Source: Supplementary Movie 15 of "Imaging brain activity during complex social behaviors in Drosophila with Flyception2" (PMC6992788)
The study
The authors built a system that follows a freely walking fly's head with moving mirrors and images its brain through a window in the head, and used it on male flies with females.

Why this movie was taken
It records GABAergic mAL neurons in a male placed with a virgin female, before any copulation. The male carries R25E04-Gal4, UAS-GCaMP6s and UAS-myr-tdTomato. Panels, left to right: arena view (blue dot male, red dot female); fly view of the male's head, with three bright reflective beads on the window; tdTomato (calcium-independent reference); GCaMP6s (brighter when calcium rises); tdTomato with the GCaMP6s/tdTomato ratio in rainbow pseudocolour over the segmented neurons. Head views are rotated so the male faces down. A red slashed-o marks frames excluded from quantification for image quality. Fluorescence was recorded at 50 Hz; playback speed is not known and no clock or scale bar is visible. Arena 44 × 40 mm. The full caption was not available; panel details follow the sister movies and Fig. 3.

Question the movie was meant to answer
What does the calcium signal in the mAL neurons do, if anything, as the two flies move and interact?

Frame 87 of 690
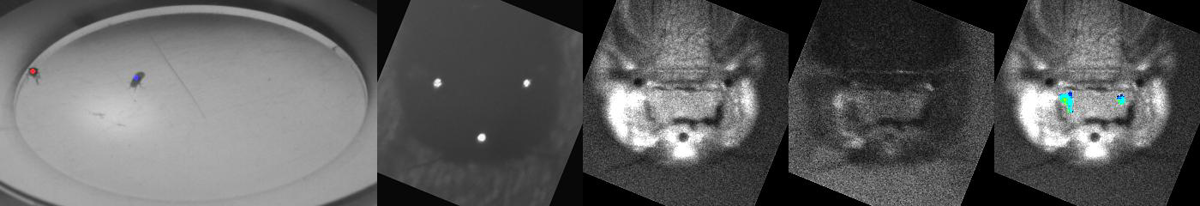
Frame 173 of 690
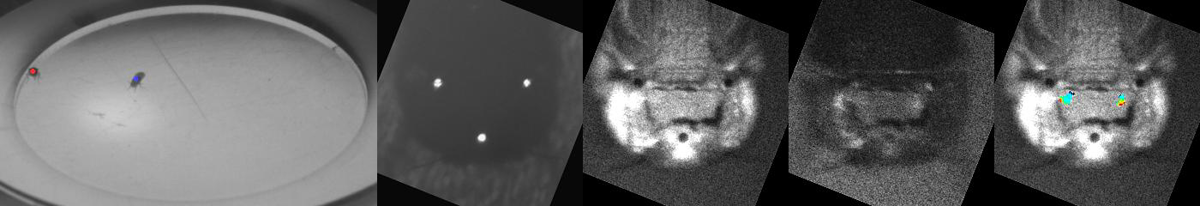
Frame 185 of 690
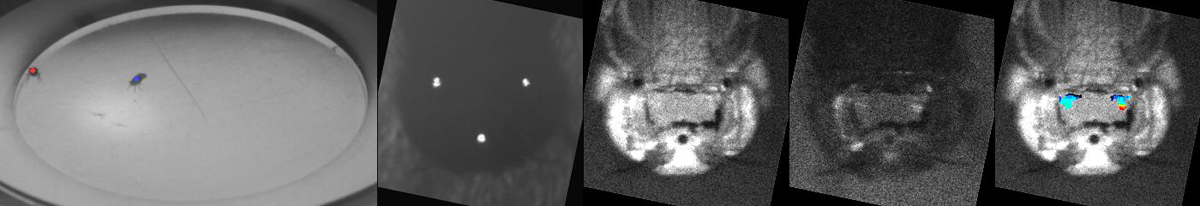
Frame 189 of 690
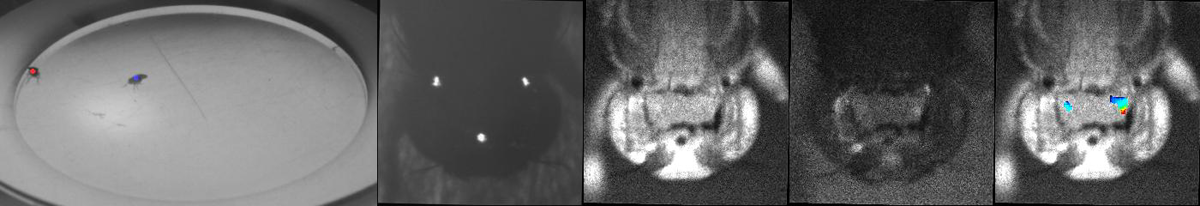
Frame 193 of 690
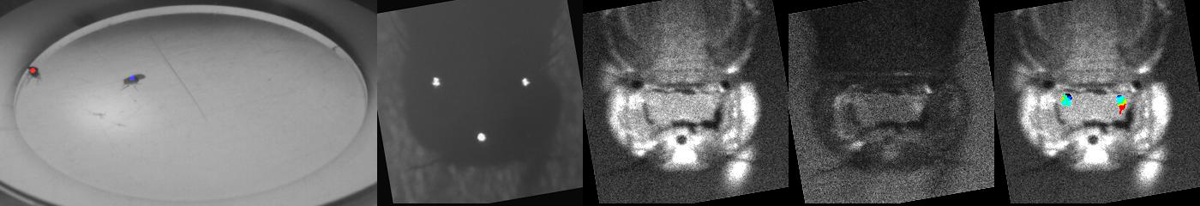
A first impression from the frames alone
One-sided mAL calcium appears to build slowly before the male turns toward the female. Seen: GCaMP6s over one patch rises by about a quarter while tdTomato there, the opposite patch and the tissue between hold nearly steady. High-ratio pixels recur by frames 138-177, the head is still, and turning starts only at about 181. Established: the best-known strong drive to mAL is foreleg contact, which is impossible at this distance. Inference: mAL may receive visual, olfactory or internal-state input, or the rise may accompany a build-up toward starting courtship. One instance cannot show that it predicts the approach.

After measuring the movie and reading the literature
One-sided mAL calcium rise without contact
In one movie, calcium in a male fly's courtship-restraining mAL neurons rose on one side of the brain for about two seconds while he stood still about 13 mm from a female and before he turned to her, but a similar rise in another male led to no approach, so nothing here shows that it announces one.

The test that would decide the main question, whether mAL rises predict approaches, cannot be run here: there is one approach from rest with a readable lead-up. What can be tested is whether the rise is real and whether similar rises occur without approach.

mAL neurons are GABAergic and restrain courtship; pheromone-sensing cells drive them. In this movie a virgin male stands still about 13 mm from a female for over three seconds, then goes to her.

The rise is real. With fixed, registered regions, one compact GCaMP spot brightens by 17.8 grey levels against a spatial spread of 1.0, while tdTomato there and the other hemisphere stay flat. Held-out frames give 18.2. The background-subtracted signal doubles at the spot, but rises only a third six pixels away. Onset is near frame 60 and the turn near 181, about 2.4 s at the stated half-speed playback. The head shifts slightly over the same frames, and its trend correlates with the spot (0.90), but the detrended correlation is zero.

Approach is a different matter. Of 2 far-apart rises, 1 was followed by one. In Movie 17 a mated male has left the female and stands about 21-22 mm away; one hemisphere climbs from 25 to 58 over about eight seconds, the other stays near 21, and no approach follows. Red rose early in that stretch, but from frame 441 green gains 36% with red steady. Requiring a still head, one-sided rises also occur in Movie 14 with the flies close, and later in the main movie beside the female; none in Movies 13 or 16. The GFP control gave none, but offered only six still windows, one with a 31% change on one side, so it is a weak control.

So the narrow claim, mAL can rise on one side without current contact, holds in 2 of 2 far-apart still periods. Ongoing activity is my best guess. An after-response to earlier contact is the closest rival: Movie 17's male had just left the female, and the main movie's history is unrecorded. No female movement timed the main ramp. The drop during his approach is real in green but mixed with movement and changing red.

The paper does not describe this episode; its legend gives only the later rise. Fig. 3 already plots diverging hemispheres, variable timing, a mean rise just before closest approach among mostly nearby flies, and activity in single males. What remains new is a described case in a still, distant male. Cause and function are untested, and I claim nothing beyond these two males.

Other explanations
(1) Slow after-response to earlier contact or pheromone, about 25%. For: Movie 17's rise begins seconds after the flies part; Fig. 3d times-to-peak reach about 11 s. Against: none decisive; the main movie's earlier history is not recorded, and he is apart at least 1.2 s before onset.
(2) Sight or smell of the female at a distance, about 10%. For: she is in view on his right. Against: she made no motion above noise in frames 3-180, so nothing times the ramp.
(3) Preparation for, or gating of, the approach, about 10%. For: peak near the turn, then a fall, resembling the authors' note on Movie 16. Against: Movie 17, no approach; in the main movie another one-sided rise (windows starting 431-491, +31 to 48%) happens beside the female with the male standing; activating mAL suppresses courtship.
(4) Optical artefact, about 5%. For: slow head movement, rim trend r 0.90 with the spot; the GFP movie gave one +33% window under the looser criterion and a still window with up to 31% change in green on one side. Against: detrended r 0.00, flat red at the spot, compact shape.

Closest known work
Nearest: PMC6992788 (opened): same neurons and movies; plots hemispheric divergence, variable timing and single-male activity. Left as new: one described case of a one-sided rise in a still male at about 13 mm, plus one at about 21 mm in Movie 17.
PMC4695383 (opened passages): pheromone-sensing cells activate mAL, and mAL activation suppresses courtship; no pre-approach signal in free males in those passages.
PMC10403364 (opened passages): cVA pathway neurons respond more to a fly on one side, over a 5 mm range; other cells, shorter range.
PMC11604218 and PMC11540906 (opened, mAL searched): passages returned contained no mAL result, so they do not test it.

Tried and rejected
Mask growth: fixed ROIs show the rise. Choosing the best spot: held-out frames give the same size. Drift, bleaching, saturation, duplicate frames: excluded. Head pitch: shares the trend, no detrended relation. Female motion as trigger: none above noise. Pre-approach test in Movie 17: he approaches from about frame 21; image-left is about 30 at frames 1-5 and falls as he runs, but motion (fluorescence dropping on both sides) makes it unreadable and its earlier history is absent; not counted either way. Laterality rule: not supported; the main movie rises opposite the female, Fig. 3b stays higher on her side. Movie 16: looser-criterion hits vanish when the head must be still. GFP control: only 6 still windows, weak null.

